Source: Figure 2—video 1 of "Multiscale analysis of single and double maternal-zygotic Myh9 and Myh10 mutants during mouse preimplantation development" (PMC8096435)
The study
The authors remove non-muscle myosin II heavy chains, the motor proteins that make actomyosin contract, from mouse embryos and follow preimplantation development. Myh9 encodes heavy chain II-A and Myh10 encodes II-B. Maternal-zygotic (mz) mutants lack both the maternally supplied product and the embryo's own gene.

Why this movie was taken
It is the long-term part of the single-mutant analysis. Three panels: wild type (left), mzMyh9 (middle), mzMyh10 (right), from the 4-cell stage. Greyscale images without a fluorescent marker. The coat around each embryo is the zona pellucida; parts of other embryos show at the panel edges. One image every 30 min. Each panel has its own clock, in hours after the last division of the third wave of cleavages, so negative times come before it. All start at -8.5 h; in the last frame the clocks read 32.5, 28.0 and 32.5 h. Scale bar 20 µm.

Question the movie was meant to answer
How do the divisions, shape and overall development of embryos lacking Myh9 or Myh10 compare with wild type over this period?

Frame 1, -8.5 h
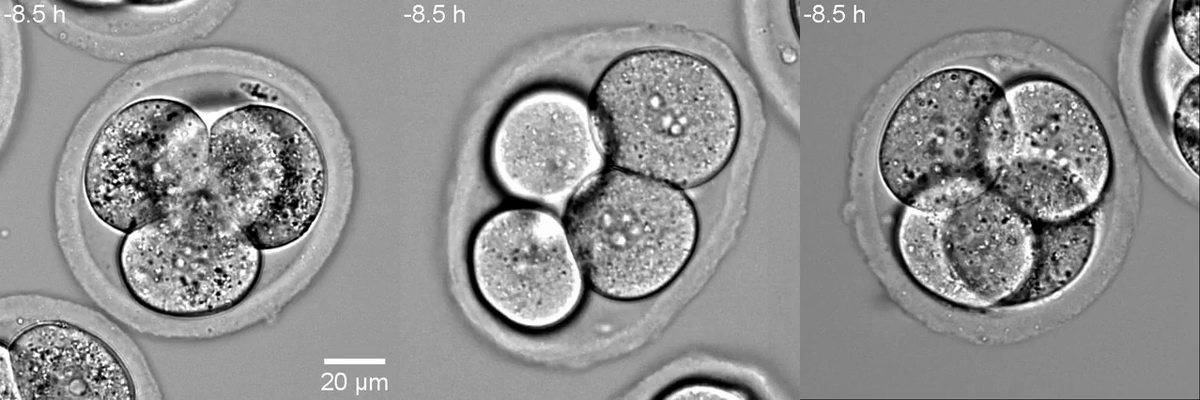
Each zona pellucida encloses a mouse embryo whose few blastomeres must cleave, adhere, change shape and sort themselves into a blastocyst. Actomyosin is needed at several of these steps. Myosin II in the contractile ring splits each cell at cytokinesis. Known work on the 8-cell stage shows that cortical contractility then rises at the free surfaces and stays low at E-cadherin contacts, so cells flatten together in compaction. Later, contractility differences help internalise cells, and the outer trophectoderm pumps fluid to open the blastocoel. Removing heavy chain II-A or II-B, including the maternal supply, asks which of these steps each motor supports and whether the other can compensate.

All three embryos are around the 4-cell stage and uncompacted: their blastomeres bulge as separate domes with deep clefts between them, as expected before cortical tension rises. Wild-type and mzMyh10 cells are stacked in depth, while the mzMyh9 cells lie in a flatter cluster within an elongated zona, an arrangement that one embryo cannot tie to genotype. Two mzMyh9 blastomeres show clustered round bodies, probably nucleoli, suggesting interphase nuclei. The smaller-looking mzMyh9 cells have bright, defocused rims, so unequal division cannot be concluded. Both mutants have evidently completed earlier cleavages, so neither motor alone is indispensable for cytokinesis so far.

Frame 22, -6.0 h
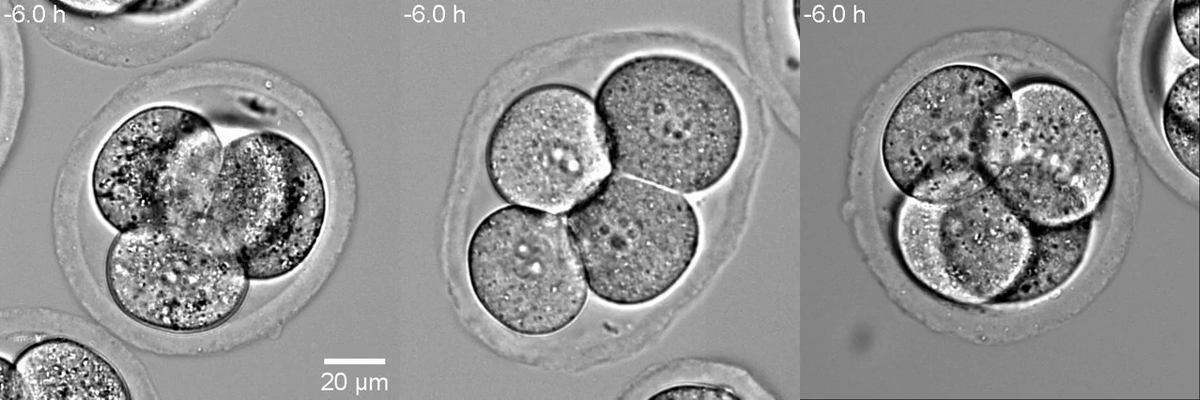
The embryos spend these 2.5 h mostly in interphase of the 4-cell stage. No blastomere rounds up, furrows or splits, so the third cleavage lies ahead. The cells are probably growing their transcript and protein pools and replicating DNA, none of which is visible here.

The clearest evidence is in mzMyh9, where a focus change brings the two pale cells into view and all four blastomeres now show clustered nucleoli. Nucleoli disassemble in mitosis, so these nuclei are intact. The newly focused cells are closer in size to their lower neighbour, so much of their earlier smallness was optical; the largest blastomere still stands out in this plane, but volumes cannot be judged.

Wild-type blastomeres shift modestly over one another inside the zona, while mzMyh10 cells barely move. Deep clefts remain in all three, so compaction has not begun, and this interval gives no evidence that losing either heavy chain has an effect.

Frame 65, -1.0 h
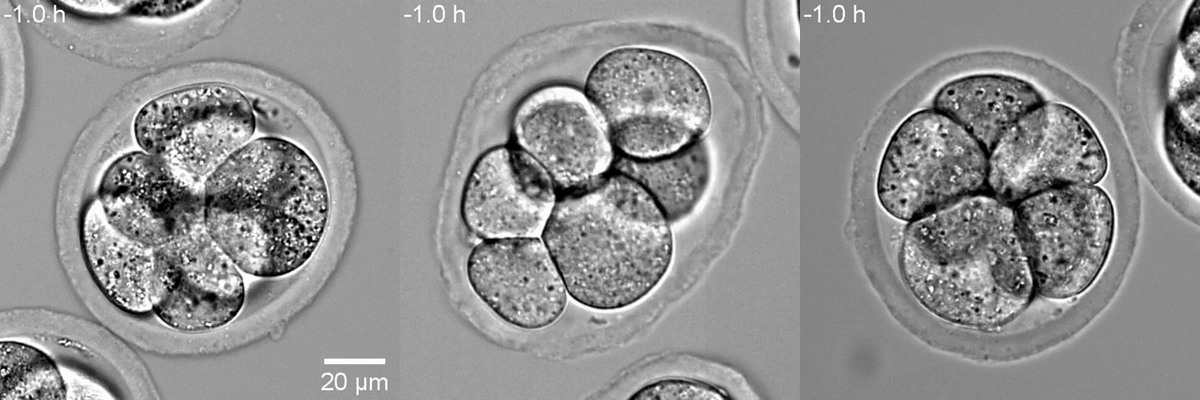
The third cleavage is now under way in all three embryos, turning 4-cell into 8-cell embryos. mzMyh9 shows the order best, because nucleoli disassemble as each cell enters mitosis. After about three quiet hours, both left-hand blastomeres have lost theirs by -2.5 h, the upper-right one by -2.0 h and the lower-right one only after -1.5 h. Division follows about an hour later: the lower-left blastomere is two smaller cells by -1.5 h and the upper-right one by -1.0 h. The upper-left one drops from about 42 to 35 µm across by -2.0 h, so it has probably divided in depth, leaving a sister beneath it.

Wild type shows a furrow directly: at -1.5 h its lower cell is notched along one flank, while its upper-left cell has already split. In mzMyh10, the two upper blastomeres have become four wedge-like cells by -1.5 h. The clock puts at least one division still ahead in each embryo; the large, nucleolus-free mzMyh9 cell is probably a mother in mitosis, but a failed division cannot yet be excluded.

Furrows can therefore form without II-A or without II-B, probably driven by the remaining heavy chain. Clefts persist, so compaction has not begun. Because clocks are aligned to this wave, similar timing does not exclude an earlier delay.

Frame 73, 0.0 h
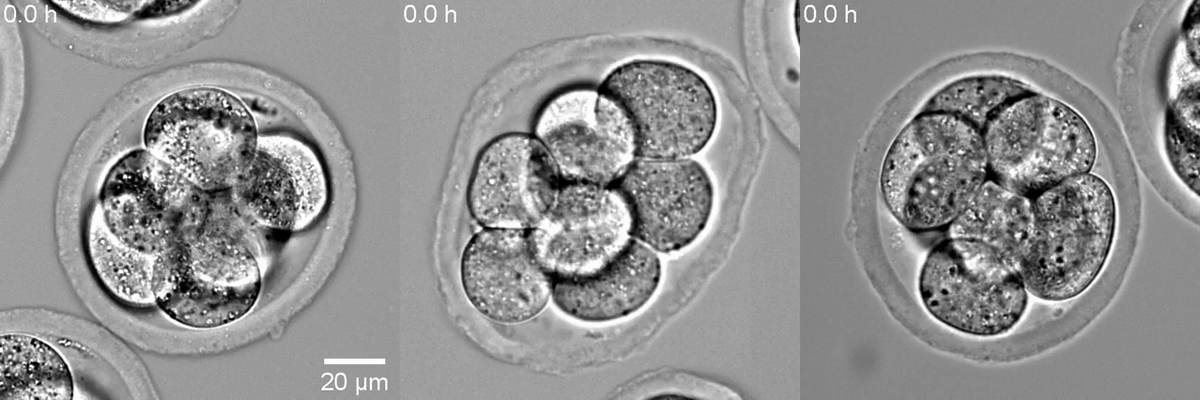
The embryos complete the third cleavage, and the mzMyh9 cell left in doubt was indeed a mother in mitosis: it stays whole and rounded until -0.5 h, then is replaced by two smaller cells by 0.0 h. Cytokinesis therefore fits within about half an hour without II-A, probably because II-B and other ring components suffice for this furrow. The large wild-type and mzMyh10 cells divide slightly earlier, by -0.5 h. Overlapping outlines appear in the left-hand mzMyh10 cell by 0.0 h, but that cell was itself born by -1.5 h and is too young to divide again, so a deeper cell is probably showing through. Half-hour sampling cannot reveal small differences in furrow speed.

Daughters also settle into new positions. The upper-right mzMyh9 pair, previously overlapping in depth, now lies side by side with a flat shared contact, suggesting adhesion is working without II-A. Seven mzMyh9 outlines are distinguishable; the eighth cell is probably hidden beneath the upper-left one.

Free surfaces remain strongly domed in all three embryos, so compaction, a stronger test of cortical tension, has yet to begin.

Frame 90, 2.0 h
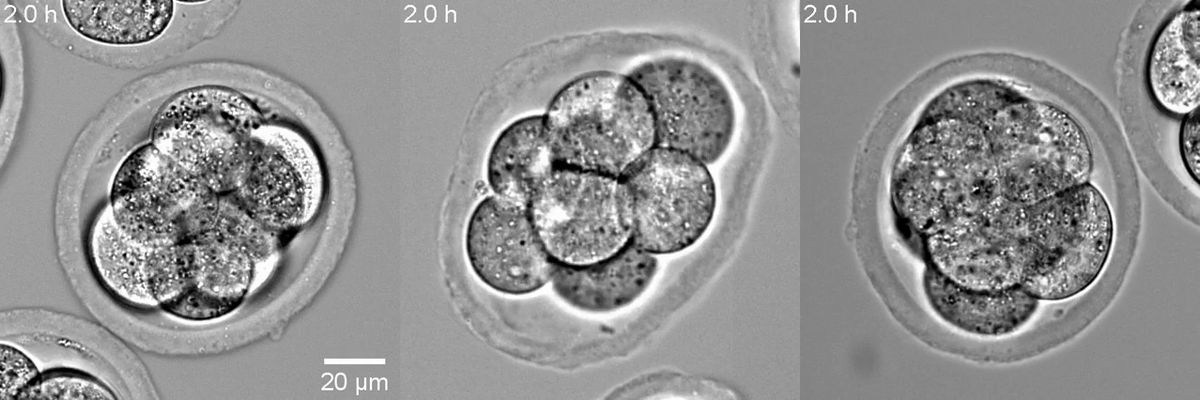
The embryos enter 8-cell interphase, and their blastomeres start to rebuild contacts after division. mzMyh10 changes most: between 1.0 and 2.0 h its upper cells flatten together, the clefts between them become shallow, and the two right-hand cells share a long, straight contact, while the lowest cell still bulges. This looks like the start of compaction, probably with II-A-driven tension at free surfaces pulling cells onto E-cadherin contacts. Overlap and changing focus exaggerate the blurring of boundaries, but not the smoother outline.

Wild-type cells nestle slightly closer but remain domed. mzMyh9 cells also stay round with deep clefts, although the two central cells gain a straighter interface. In its right-hand cell, nucleoli come into view from 0.5 h, consistent with nuclear reassembly after mitosis. The flat contact I cited at 0.0 h is already lost from view by 0.5 h, so it was weak evidence for adhesion. Wild type is not clearly ahead of mzMyh9, so a compaction defect cannot yet be inferred.

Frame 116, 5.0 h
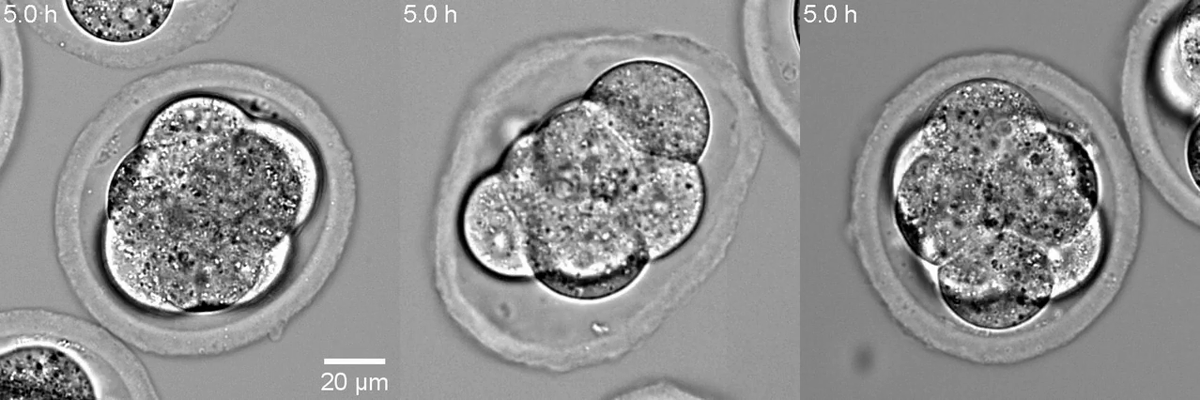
Compaction is now under way in all three 8-cell embryos, most completely in wild type. Its blastomeres draw together over the 3 h, individual boundaries fade and the clefts become shallow notches. Tension probably rises at the free surfaces while E-cadherin contacts stay slack, so contacts widen without any division being visible.

mzMyh9 cells also adhere. The gap between the two central cells largely closes by 3.0 h, straight contacts form around them, and the upper-left flank flattens between 3.5 and 5.0 h. Yet the upper-right, lower-left and lowest cells still bulge, so compaction is uneven. Weaker cortical tension without II-A, partly supplied by II-B, would explain this, but delay or the flatter cell arrangement could too. Nucleoli visible in several cells indicate interphase.

mzMyh10 looks more lobed from 3.5 h, after its cells shift or the focus changes, and its lowest cell stays domed. The smoothness I read at 2.0 h as early compaction was therefore partly a matter of view.

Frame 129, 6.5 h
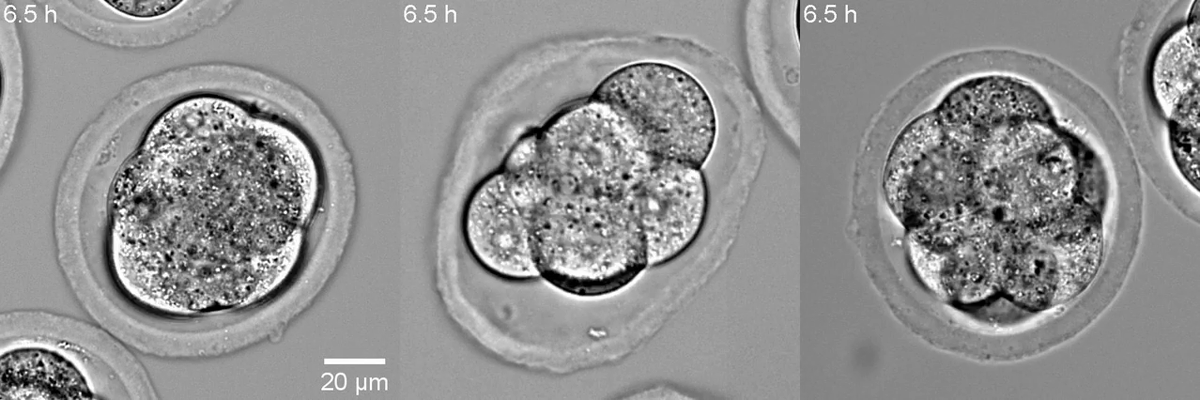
Wild type continues to compact, and this is the clearest biological change of the interval. Its lower-right notch becomes shallower between 5.0 and 6.0 h and the outline rounds off, although the uppermost cell still bulges slightly. No cell divides, so the smoothing comes from existing blastomeres widening their contacts, probably as cortical tension keeps rising at their free surfaces.

mzMyh9 hardly changes. Its cells keep their contacts, but the upper-right blastomere remains a nearly round dome and the flanking cells still bulge. The gap from wild type therefore widens, which favours weak or slow compaction without II-A over a passing difference. Nucleoli still visible in the flanking cells place them in interphase rather than mitotic rounding.

mzMyh10 remains lobed. The two lobes meeting at a notch at its base by 6.5 h are not evidence of division: the zona and a neighbouring embryo change appearance too, so a focus shift probably exposes overlapping cells. Its compaction cannot be ranked from this view.

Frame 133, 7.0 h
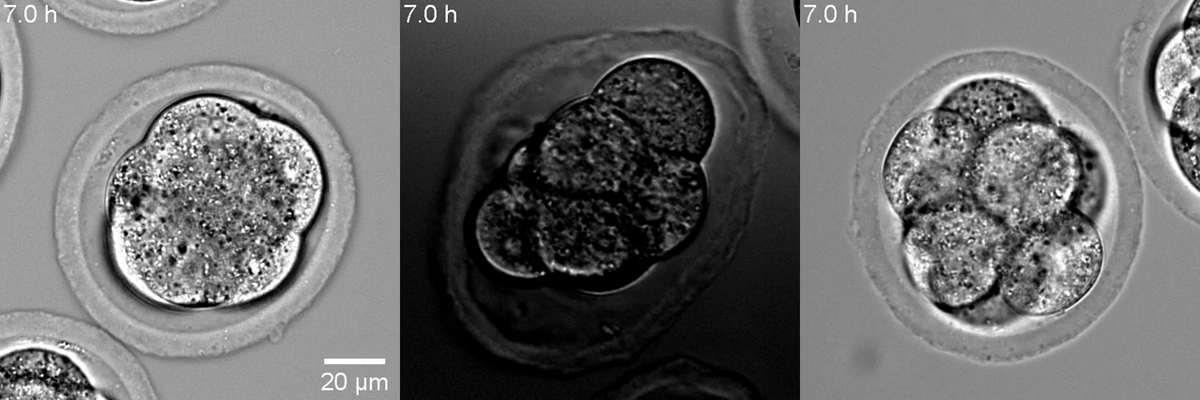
Over this half hour none of the three embryos visibly divides, and the 8-cell blastomeres stay adherent but not fully flattened. Wild type still forms one cohesive mass with mostly faded boundaries, yet the notches beside its right-hand cell are sharper again. Compaction is therefore not advancing steadily in this view: the smoothing I described at the lower right up to 6.5 h was at least partly reversible or focal. A transient loss of tension or early mitotic rounding could also deepen a notch, but neither can be identified here.

mzMyh10 now shows separate, domed blastomeres with distinct boundaries, especially at the lower right. Focus probably contributes, but the rounded free surfaces suggest that its contacts have spread less than in wild type.

mzMyh9 keeps its arrangement, with a domed upper-right cell; the sudden darkening is an illumination change, not cell death. The left flanking cell retains a nucleolus-like body, consistent with interphase, so its persistent bulge is not mitotic rounding.

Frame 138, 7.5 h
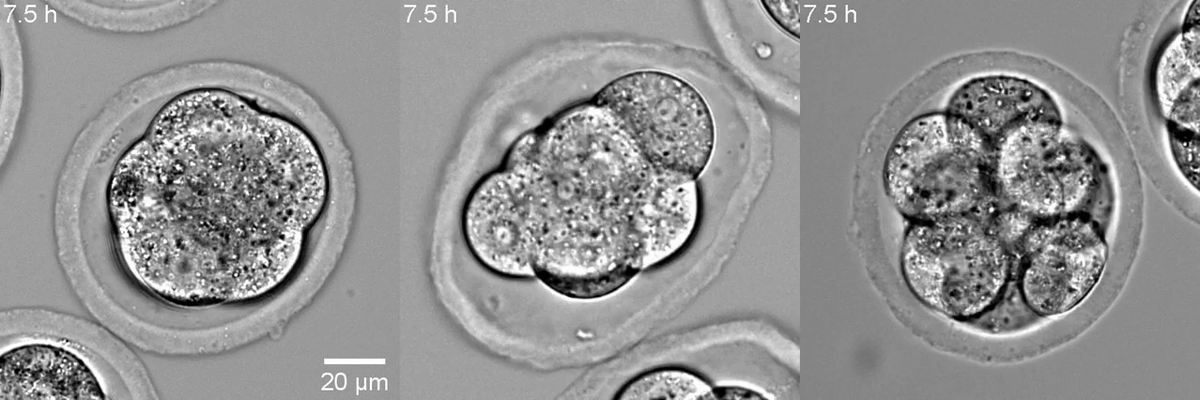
All three embryos remain 8-cell-stage aggregates over this half hour, with no visible division and no clear advance in compaction. The most useful evidence is in mzMyh9: with normal illumination back and a slightly different focus, round nucleolus-like bodies stand out in the left flanking cell, a central cell and the domed upper-right cell. That places the upper-right cell in interphase too, so its bulge is not mitotic rounding; low cortical tension without II-A, letting it spread too little on its neighbours, remains the likelier cause. The central cells stay tightly joined, so adhesion itself works.

mzMyh10 blastomeres look rounder, with deeper clefts converging at the embryo's centre. Focus explains part of this, and without visible nuclei, early mitotic rounding cannot be separated from weak compaction.

Wild type keeps its broad contacts, but its upper and right-hand cells still bulge between notches, so it too is incompletely compacted and its lead over mzMyh9 is a matter of degree.

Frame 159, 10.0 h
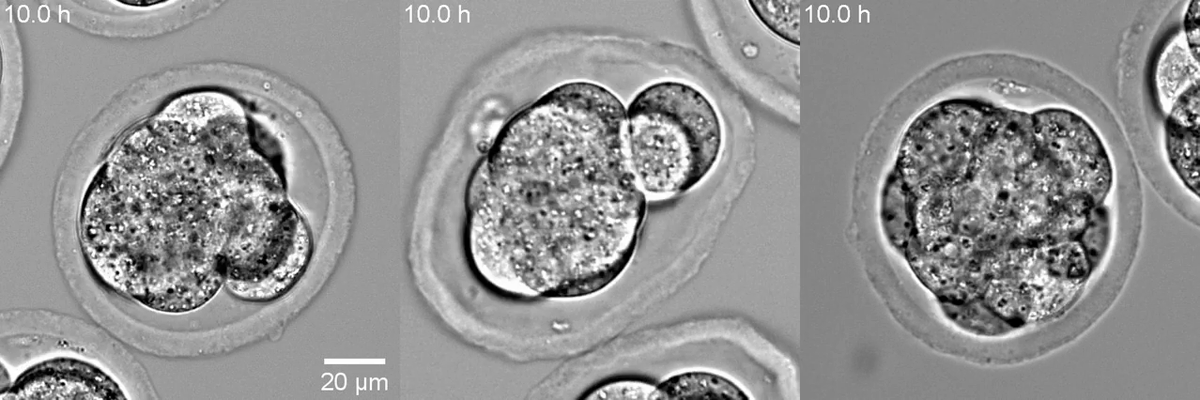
The embryos enter the fourth cleavage, from 8 towards 16 cells, and mitosis temporarily disrupts compaction. In wild type, blastomeres bulge from the compact mass from 8.5 h and smaller cells appear by 9.5 h; by 10.0 h most of the mass has smoothed again, leaving a lower-right group protruding. Mitotic rounding probably loosens contacts, which the daughters then rebuild.

mzMyh9 gives the clearest division. Its domed upper-right cell, about 41 µm across, loses its visible nucleus by 8.5 h, stretches at 9.0 h, and by 9.5 h two cells about 30 µm across lie in its place, one resting on the mass and one nearly detached. Together they roughly account for the mother's volume, so II-A is dispensable for this cytokinesis too. A second outline overlaps the detached cell by 10.0 h, but its origin cannot be traced. The main mass becomes an almost smooth oval, so these cells can compact substantially without II-A, late rather than never, although the detached cell remains outside it.

mzMyh10 gains smaller lobes at 8.0 h, then closes its clefts by 9.0–10.0 h. Its roundness at 7.5 h may therefore have been partly mitotic, weakening my case for poor spreading. Overlap prevents exact counts and any judgement of which daughters are internalised.

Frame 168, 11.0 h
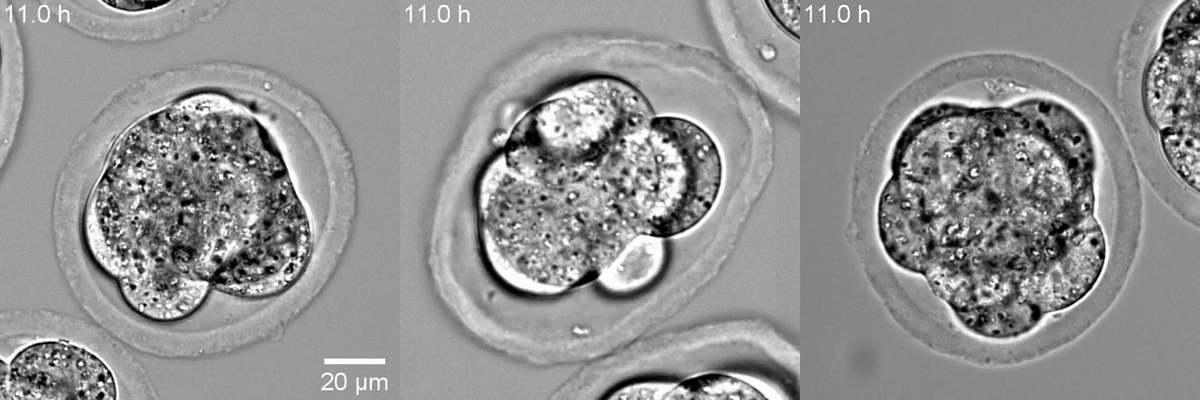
The embryos are still passing through the fourth cleavage, losing and rebuilding compaction cell by cell as divisions proceed asynchronously. mzMyh9 shows this best. Between 10.0 and 10.5 h the detached daughter and the cell overlapping it draw onto the main mass, and the nearer of the two spreads a broad contact, so cells can re-adhere without II-A. By 11.0 h the formerly smooth mass has broken into lobes: an upper cell or overlapping pair bulges above a deep notch, and a small, bright, rounded body protrudes at the base. These are probably more mitotic or newly divided cells, but no furrow is caught, and the small body could be a defocused daughter or a bleb. The smooth oval I took as late compaction at 10.0 h was therefore short-lived.

In wild type, a basal cell bulges out by 10.5 h and begins to flatten back by 11.0 h, while the lower-right group merges more broadly with the mass. mzMyh10 keeps a cohesive centre but bulging peripheral cells; overlap hides whether its contacts are widening.

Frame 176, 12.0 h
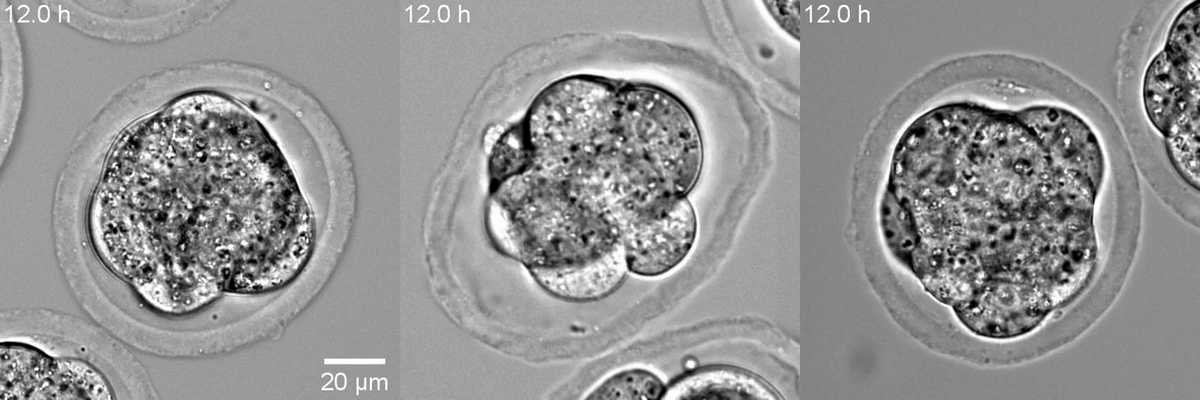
The embryos are leaving the fourth cleavage, and their daughters are pulling back together after mitosis. In mzMyh9 this follows another burst of change: by 11.5 h the large, lower-left part of the mass has given way to several smaller rounded cells, including a nearly detached one on the left flank. Divisions probably occurred in that half hour, though rotation and refocusing may also reveal cells hidden before. By 12.0 h the lower-left cells broaden their contacts, and the left-flank cell shows only as a small wedge between neighbours, either drawn in or turned partly out of view. The small basal body at 11.0 h gives way to a full-sized granular cell in the same place, so it was probably a defocused cell, not a bleb.

Re-adhesion therefore proceeds without II-A, but deep notches persist. Wild type shows the smoother recovery, its basal bulge flattening without visible division. mzMyh10 also compacts: its lower-right lobes merge into the outline, leaving a notch at the top, so II-B loss does not prevent post-mitotic spreading.

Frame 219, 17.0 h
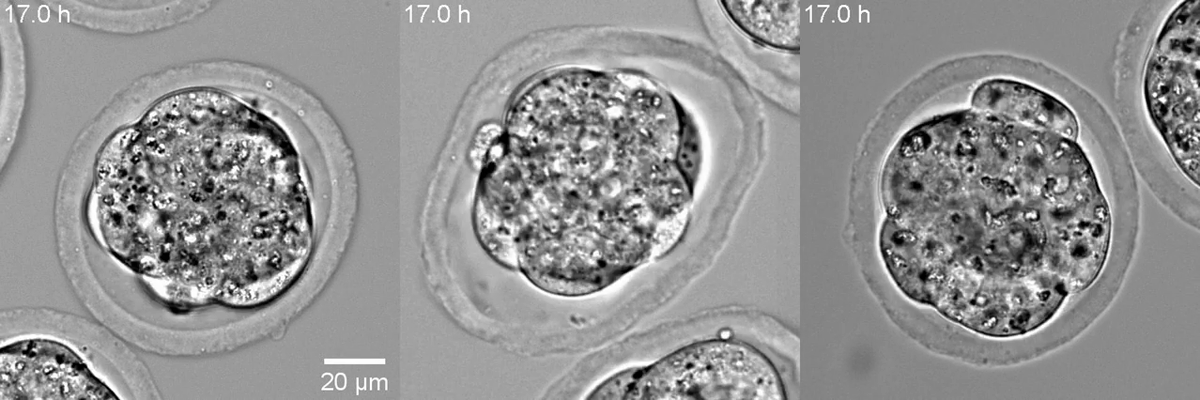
The embryos spend these five hours probably mostly in 16-cell interphase, tightening their contacts after the fourth cleavage. mzMyh9 changes most: its deep lower-right notch becomes shallow by 13.5 h, the bulging lower-left cell flattens gradually between 14.0 and 17.0 h, and a nearly oval mass results. Unlike the brief smoothing at 10.0 h, this advance lasts for hours, so II-B probably supplies enough surface tension for slow compaction. A small granular body remains outside on the left, perhaps a polar body or fragment.

mzMyh10 smooths gradually until 15.0 h but stays angular, with a flat shoulder cell on its upper flank. That cell bulges at 15.5 h and by 16.0 h is almost extruded, a bean-shaped body about 30 µm long, while the rest of the embryo draws into a near-sphere. Rounding for an early fifth cleavage could explain this, but no furrow or second cell is seen, and lost adhesion or a difference in tension is equally possible. By 17.0 h it lies along the mass as a cap, so contact can be regained without II-B.

Wild type stays compact; small lobes at its left and base by 17.0 h may mark mitotic rounding. No blastocoel is visible yet.

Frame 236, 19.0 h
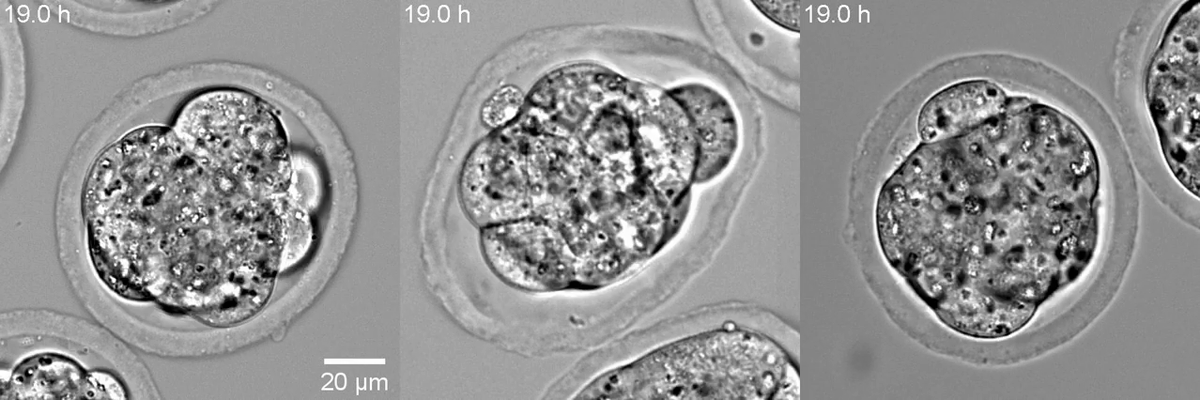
The embryos probably enter the fifth cleavage, from 16 towards 32 cells, and lose compaction locally again. Wild type stays smooth until 17.5 h, then small lobes appear on its right flank at 18.0 h and a rounded cell bulges at the top by 18.5 h. By 19.0 h several cells protrude past deep notches, as expected from asynchronous mitotic rounding, though no furrow is caught.

In mzMyh9, the thin crescent on the right becomes a near-sphere by 17.5 h, probably through mitotic rounding. It does not visibly divide, and by 19.0 h it is a broader-based dome, so its contact is being rebuilt or it has turned. Cell boundaries reappear in the mass from 18.0 h; the dark internal outline may be overlapping cells and is not yet evidence of a lumen.

mzMyh10 shows lobes on its left flank only at 17.5 h, perhaps a brief division or a focus change. Its upper cell shifts leftward and rounds again, so the spreading at 17.0 h did not lead to integration.

